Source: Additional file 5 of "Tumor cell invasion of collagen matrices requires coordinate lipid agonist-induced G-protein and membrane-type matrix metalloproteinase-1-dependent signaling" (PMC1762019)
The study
The authors use human tumor cell lines to test how two lipid signaling molecules, lysophosphatidic acid (LPA) and sphingosine 1-phosphate, and matrix metalloproteinases (MMPs) affect cell movement on flat collagen-coated surfaces and in three-dimensional collagen gels.

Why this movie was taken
It is the LPA condition, without MMP inhibitor, for cells embedded inside a gel; companion movies show LPA with the MMP inhibitor GM6001 and cells on collagen-coated plastic. HT1080 human fibrosarcoma cells stably expressing nuclear-localized GFP (green, marks nuclei for tracking) were mixed 1:1 with non-fluorescent HT1080 cells, so not every cell is green. They sit within a 3.75 mg/ml type I collagen gel containing 1 µM LPA. Single panel: green fluorescence over a grey image that appears to be transmitted light. The movie covers 24 h; the related figure gives 15 min between images, which fits the 97 frames. 20× magnification; no scale bar or clock is visible in the frames supplied.

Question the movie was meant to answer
What do individual cells embedded in a collagen gel containing LPA do over 24 h, in position and shape?

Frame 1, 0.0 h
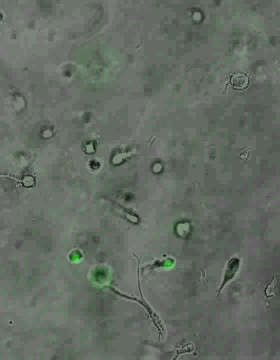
These HT1080 fibrosarcoma cells are embedded in a dense mesh of type I collagen, so to move they must grip fibres through integrins, push out protrusions, and either squeeze through pores or clear a path. In other work, HT1080 cells cut paths through collagen with surface proteases such as MT1-MMP (MMP-14) (PMC6627020), and LPA-driven invasion of a breast cancer line needs both Rac and Rho (PMC3819718), which favour protrusion and actomyosin contraction respectively. With MMPs uninhibited here, the movie asks what shapes and paths the cells adopt when LPA is present and proteolysis is possible.

The population starts out mixed. Many cells are rounded, some with short, fine extensions, while others are already polarised: a teardrop cell tapers into a process, another carries a long thin tail, and a branched cell or overlapping cells extend slender arms, probably along collagen paths. Such extensions suggest that some cells have already engaged the matrix, though one frame cannot show which are moving or which end leads. The round cells may be not yet spread, weakly attached, dividing or dying; a dark granular one could be dying. Cells at many focal depths confirm a three-dimensional culture. Nuclear GFP marks only a few cells clearly, including a round one and an elongated one, as expected from the mixture with unlabelled cells and defocus.

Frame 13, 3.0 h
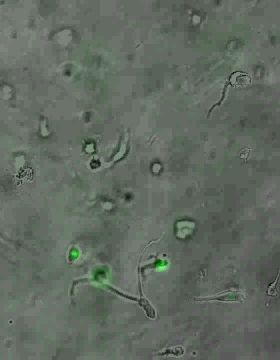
Many of these cells are remodelling their protrusions faster than they move their bodies, as expected if LPA-driven Rac protrusion and Rho/ROCK contraction alternate against the collagen. The round cell with short extensions grows one long, thin, kinked process within three hours while its body stays put, probably testing a path along the fibres. The branched cell's lower arm shortens and thickens into a compact body, while its upper arm lengthens and curves. From about 1.8 h a bent arm also emerges on the far side of the defocused GFP-positive cell, in line with the branched cell's own arm, which probably passes across it.

Real translocation also occurs: the teardrop cell elongates, shifts its body and GFP-marked nucleus roughly two round-cell diameters toward its tapered end within an hour, so the taper is its leading process. It then swings to a new axis by 1.5 h and extends a fresh process. Another cell rounds and re-elongates repeatedly.

The long-tailed cell loses its tail by 1.5 h and turns irregular and granular, perhaps blebbing or dying. The dark granular cell briefly extends a thin process, which argues against its being dead.

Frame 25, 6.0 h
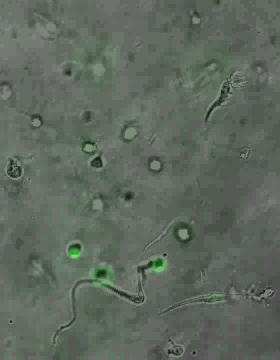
Several cells now complete the step that protrusion only prepared: the nucleus and body follow an established process. The GFP-marked spindle cell advances its tapered front while its nucleus drifts slightly rearward until about 4.5 h and stays behind until 5.5 h; the nucleus then jumps forward by well over its own length within half an hour. Probably the nucleus was held at a tight collagen passage until local MMP cleavage, actomyosin force or both freed it; in other work, HT1080 nuclei move through confining collagen in such bursts, which come as the deformed nucleus recoils (PMC6627020). A neighbour's branched protrusions reach its rear, perhaps entering the same track.

The cell with the kinked process moves its bulk into that process, whose tip barely advances, leaving a ruffled remnant behind. The process therefore became a route.

The branched cell, or overlapping cells, absorbs its compact lower end while its opposite arm lengthens steadily along a curved path; both nearby GFP nuclei stay nearly still. Its fine upper arm slides away from the branch, so it may belong to another cell.

The central spindle cell straightens, then rounds up by 5 h, through retraction or possibly mitotic entry.

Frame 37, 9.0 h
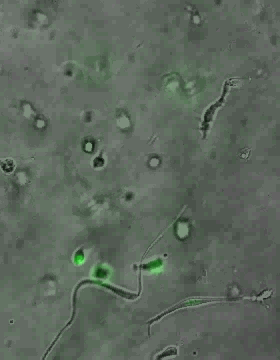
The migrating cells now differ in how tightly the nucleus is coupled to the leading process. The GFP-marked spindle cell's nucleus moves forward steadily with its front, unlike the earlier jump, so resistance around it has probably eased through cleavage, fibre displacement or both. Its tip kinks sharply by 9 h, probably taking a new collagen path, while a thin tail still reaches toward the neighbour behind.

The long curved cell instead extends its lower arm out of view while its thickest region stays near the bend: it stretches more than it travels. Its upright arm now looks continuous with the fine upper process, and the GFP-marked cell's stub crosses over it; this favours two overlapping cells and weakens my suggestion that the fine process was separate.

The granular spindle cell keeps feeding its body down its track as the ruffled rear shrinks, consistent with contractile retraction. Several round cells barely move, but a defocused one travels inward from the margin, so rounded outlines do not prove immobility.

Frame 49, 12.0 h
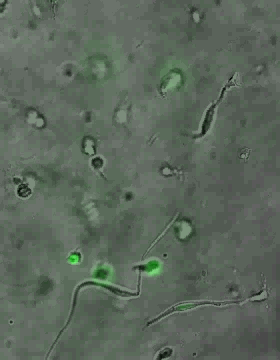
Rounded cells are now showing that they can migrate, using protrusions that last only an hour or two. One central round cell sends out a process from 9.5 h, shifts its body along it by roughly a diameter, and withdraws most of it by 11.5 h, leaving short branches. This resembles a compact grip-and-pull cycle, with actin-driven extension followed by actomyosin retraction. A dark granular cell at the margin elongates around 10 h, moves about two diameters by 10.5 h, then rounds up again with shifting lobes, possibly blebs. That speed suggests squeezing through existing space, though cleavage cannot be excluded.

Elongated cells move less. The GFP-marked spindle cell loses its kinked tip within about 15 minutes of 9.0 h, so that was a brief probe rather than the new path I suggested; its nucleus creeps forward behind a stalled front. Its rear separates from the neighbour, which later reaches it again. The granular spindle cell smooths and re-extends a branched process from its former rear, while its other end turns sideways, suggesting competing fronts. The long curved cell largely holds its shape.

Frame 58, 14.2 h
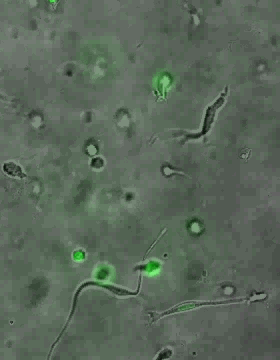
Several cells now reverse direction along paths they already occupy, showing that migration in this gel need not persist one way. The GFP-marked spindle cell withdraws its leading tip as its nucleus slides back toward the neighbour by 12.8 h. The nucleus then returns almost to its starting point by 14.2 h, while the front regrows with a forked tip. Such easy shuttling suggests an already widened track, with actomyosin pull shifting between ends; uniformly supplied LPA should stimulate motility without giving a direction. The dark granular cell likewise elongates, moves nearly out of view by 13.5 h, then re-enters.

In the granular spindle cell, the competing fronts begin to resolve: the former rear's branched process is drawn into a thicker, shorter arm as the sideways end lengthens and branches. The small round GFP-positive cell briefly probes on one side, then the other, with little net travel. The fine process above the long curved cell retracts steadily, while the curved body holds its shape.

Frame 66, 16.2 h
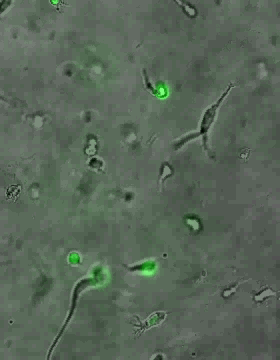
Two extended cells now abruptly give up long rear processes, showing that adhesion loss limits shape change as much as protrusion does. The long curved cell holds its shape until 14.5 h, then loses the fine upper process by 14.8 h and its upright arm and much of the adjoining segment by 15.0 h. The blunt stump then draws in as the lower arm thickens. This speed suggests stored actomyosin tension recoiling once an anchor failed. The losses run inward from the tip while the GFP-marked cell's stub remains, so fine process, arm and segment probably formed the curved cell's own rear.

The GFP-marked spindle cell keeps its polarity. Its forked front sprouts branched fingers and its nucleus follows by more than two round-cell diameters, while the long rear toward the neighbour thins to a strand from 15.2 h and is almost gone by 16.2 h. The neighbour stays behind.

The granular spindle cell thickens a third arm without moving much, so its competition between fronts is unresolved. The upper GFP-positive cell and the small teardrop cell replace old processes with newly oriented ones, consistent with LPA stimulating motility without directing it. The cell touching the central dark granular cell becomes two-lobed from about 14.8 h: division, or a second cell coming into focus.

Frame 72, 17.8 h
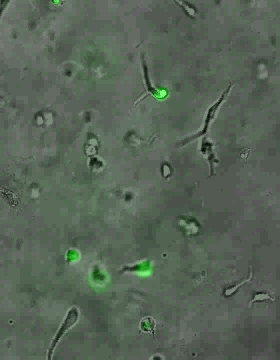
Two cells now commit their bodies to one arm. The curved cell drops its rear off the defocused GFP-positive cell within about half an hour, then creeps on as the rear fills out into a broad body above the tapering lower arm. This fast-then-slow retraction fits release of an adhesion followed by continued actomyosin contraction. The GFP-positive cell stays behind, round and nearly still, confirming that they are separate cells.

In the granular spindle cell the third, newest arm is winning: dark cell bulk slips past the branch point and by 17.5 h forms a lobed mass inside it, while the upper body narrows. The lobes may be blebs or cytoplasm squeezed at a collagen constriction.

The GFP-marked spindle cell, having lost its long rear, contracts over its fingered front and withdraws the fingers, rounding up with less than one further diameter of travel. Rear release therefore ended this bout of migration instead of speeding it. The teardrop cell also loses its tail. Meanwhile the upper GFP-positive cell lengthens one process and adds a second without moving its nucleus.

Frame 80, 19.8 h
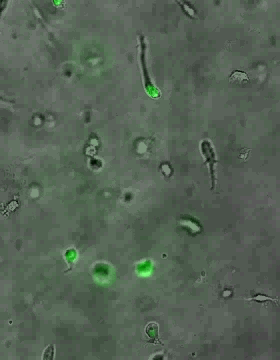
The granular spindle cell separates into two bodies. The side arm is lost between 18.0 and 18.5 h as the link to the lobed mass thins, and a gap is clear by 18.8 h. The upper body then shortens into a compact, ruffled fan while the lower one smooths and sends out a long process away from it. The bulk had passed from the upper body into the third arm within one continuous outline, and the two pieces together do not cover clearly more area than that outline did, so one cell pulled apart between opposing anchors is plausible. Ordinary division is less likely without mitotic rounding, but with neither nucleus labelled, division or two closely aligned cells remains possible.

The upper GFP-positive cell resolves its polarity: it drops its side process by 18.5 h, lengthens and thickens the other, and then its nucleus elongates and enters that arm's base, as if squeezed into the track.

The curved cell's rear recoils nearly out of view and another GFP-positive cell loses its taper, also between 18.0 and 18.5 h. Fixed specks in the gel do not shift then, so chance is likelier than a gel-wide disturbance. The small round GFP-positive cell still probes opposite sides without travelling.

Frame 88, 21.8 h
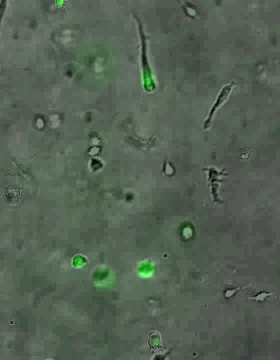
The upper GFP-positive cell is pulling its nucleus into the process it committed to earlier. The front lengthens steadily while the nucleus stays nearly still until 20.8 h; by 21.8 h the nucleus is narrow and elongated and the rear has advanced. A briefly stretched nucleus at 21.0 h that looks rounder at 21.5 h suggests repeated actomyosin pulls against a tight passage.

The two separated bodies switch shape between 21.0 and 21.5 h. The upper, compact one becomes a spindle reaching back toward its former partner; such vigorous repolarisation shows a working cytoskeleton, but not a nucleus, since enucleated cells can still polarise and migrate on simple substrates (PMC7500557). The lower one first advances smoothly, then draws in its broad rear, leaving side spikes, probably retraction fibres or new protrusions, while its front barely moves.

A central defocused cell dissolves into faint arcs, from spreading, leaving focus or possibly lysis. Elsewhere, the former GFP-marked spindle cell, now compact, withdraws a tail by 20.5 h and creeps less than one diameter, while a small round cell near the margin polarises toward its neighbour.

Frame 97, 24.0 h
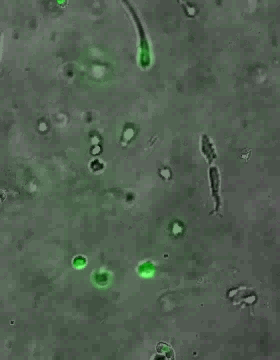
The upper GFP-positive cell now carries its whole body along its committed process, but in steps: its rear pauses, and even slips back slightly, then advances about one nuclear width by 22.5 h, pauses, and advances again between 23.2 and 23.5 h, while the front leaves view. This fits repeated rear release and actomyosin pulling, possibly once the path has been widened.

The previously separated bodies meet again. The upper one contracts by 22.5 h, then extends to its neighbour's rear by 23.0 h and stays end-to-end, thickening. The lower one absorbs its side spikes and keeps a branched tip; probably they share one collagen track.

The central cell probably did not lyse, weakening my earlier alternative: its bulk gathers at one end, its curved tail retracts, it fades from focus, and a rounded cell reappears nearby by 23.8 h. The former spindle cell reaches a dark cell with branched processes near the margin by 22.0 h and stays against it. The small pair ends in contact too, after one cell stretches away, rounds and re-extends.

Several round GFP-positive cells barely move, so with LPA and active MMPs motility remains strikingly uneven: brief, reversible shape cycles in many cells, net travel in some.

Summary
HT1080 cells in this collagen gel change position by extending a process, gripping the matrix, and then pulling nucleus and rear along it. LPA probably supports this through Rac-driven protrusion and Rho/ROCK contraction, with MMPs available to cut collagen, but neither signalling nor proteolysis is visible here. The population begins with round, teardrop and branched cells (0.0 h). In the teardrop cell, which becomes the GFP-marked spindle, the nucleus lags and then jumps forward between 5.5 and 6.0 h. It slides back by 12.8 h and returns by 14.2 h; the cell then follows its original front, loses its long rear by 16.2 h, and rounds up by 17.8 h. It later creeps on to meet another cell by 22.0 h. The long curved cell stretches until 14.5 h, abruptly loses its rear by 15.0 h, and withdraws almost out of view by 19.8 h. The granular spindle cell moves its bulk into a third arm by 17.5 h and separates into two bodies by 18.8 h, which rejoin end to end by 23.0 h. The upper GFP-positive cell polarises from about 18.5 h and advances stepwise until 24.0 h. Several round cells hardly travel.

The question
Individual cells repeatedly elongate, branch, retract and round up. Some translocate along their processes, sometimes reversing, while others probe or stay round with little net movement. The movie answers this clearly for the well-focused cells: compare the spindle at 9.0, 14.2 and 19.8 h, the curved cell at 9.0 and 19.8 h, the upper GFP-positive cell at 19.8 and 24.0 h, and the nearly stationary round GFP-positive cells throughout. It answers only partly for the population, because defocus, overlap and movement in depth hide some paths. This movie alone cannot show what LPA or MMP activity contributes. In the companion gel with GM6001, the nine nuclei that could be tracked all stayed within one cell diameter of their start, although the cells still put out processes. That fits a need for MMPs in travel more than in protrusion, but it is one field per condition.

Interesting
The nucleus may set the pace of migration. It lags behind an established process and then jumps at 5.5-6.0 h, and from 20.8 to 24.0 h another elongates and moves in steps. The lag is clear; a tight collagen passage as its cause is a guess, though HT1080 nuclei are known to deform and recoil in speed bursts in confining collagen (PMC6627020). Fibre imaging with nuclear tracking, combined with GM6001, myosin inhibition or lamin A/C depletion, would test it.

Cells may reuse tracks. The spindle's nucleus shuttles back and forth between 12.2 and 14.2 h, and two bodies align end to end by 23.0 h. I am moderately confident of shared paths but not of proteolytic widening. Collagen reflection imaging and a cleaved-collagen antibody would distinguish widening from pre-existing gaps.

One elongated outline becomes two motile bodies at 18.0-18.8 h. Its bulk first passes into one arm while the opposite end stays extended, so a cell pulled apart between opposing anchors is possible; division without rounding, or two closely aligned cells, is not excluded. My confidence in any one reading is low. Labelling every nucleus and membrane would decide it, and myosin inhibition would test whether contraction separates the bodies.

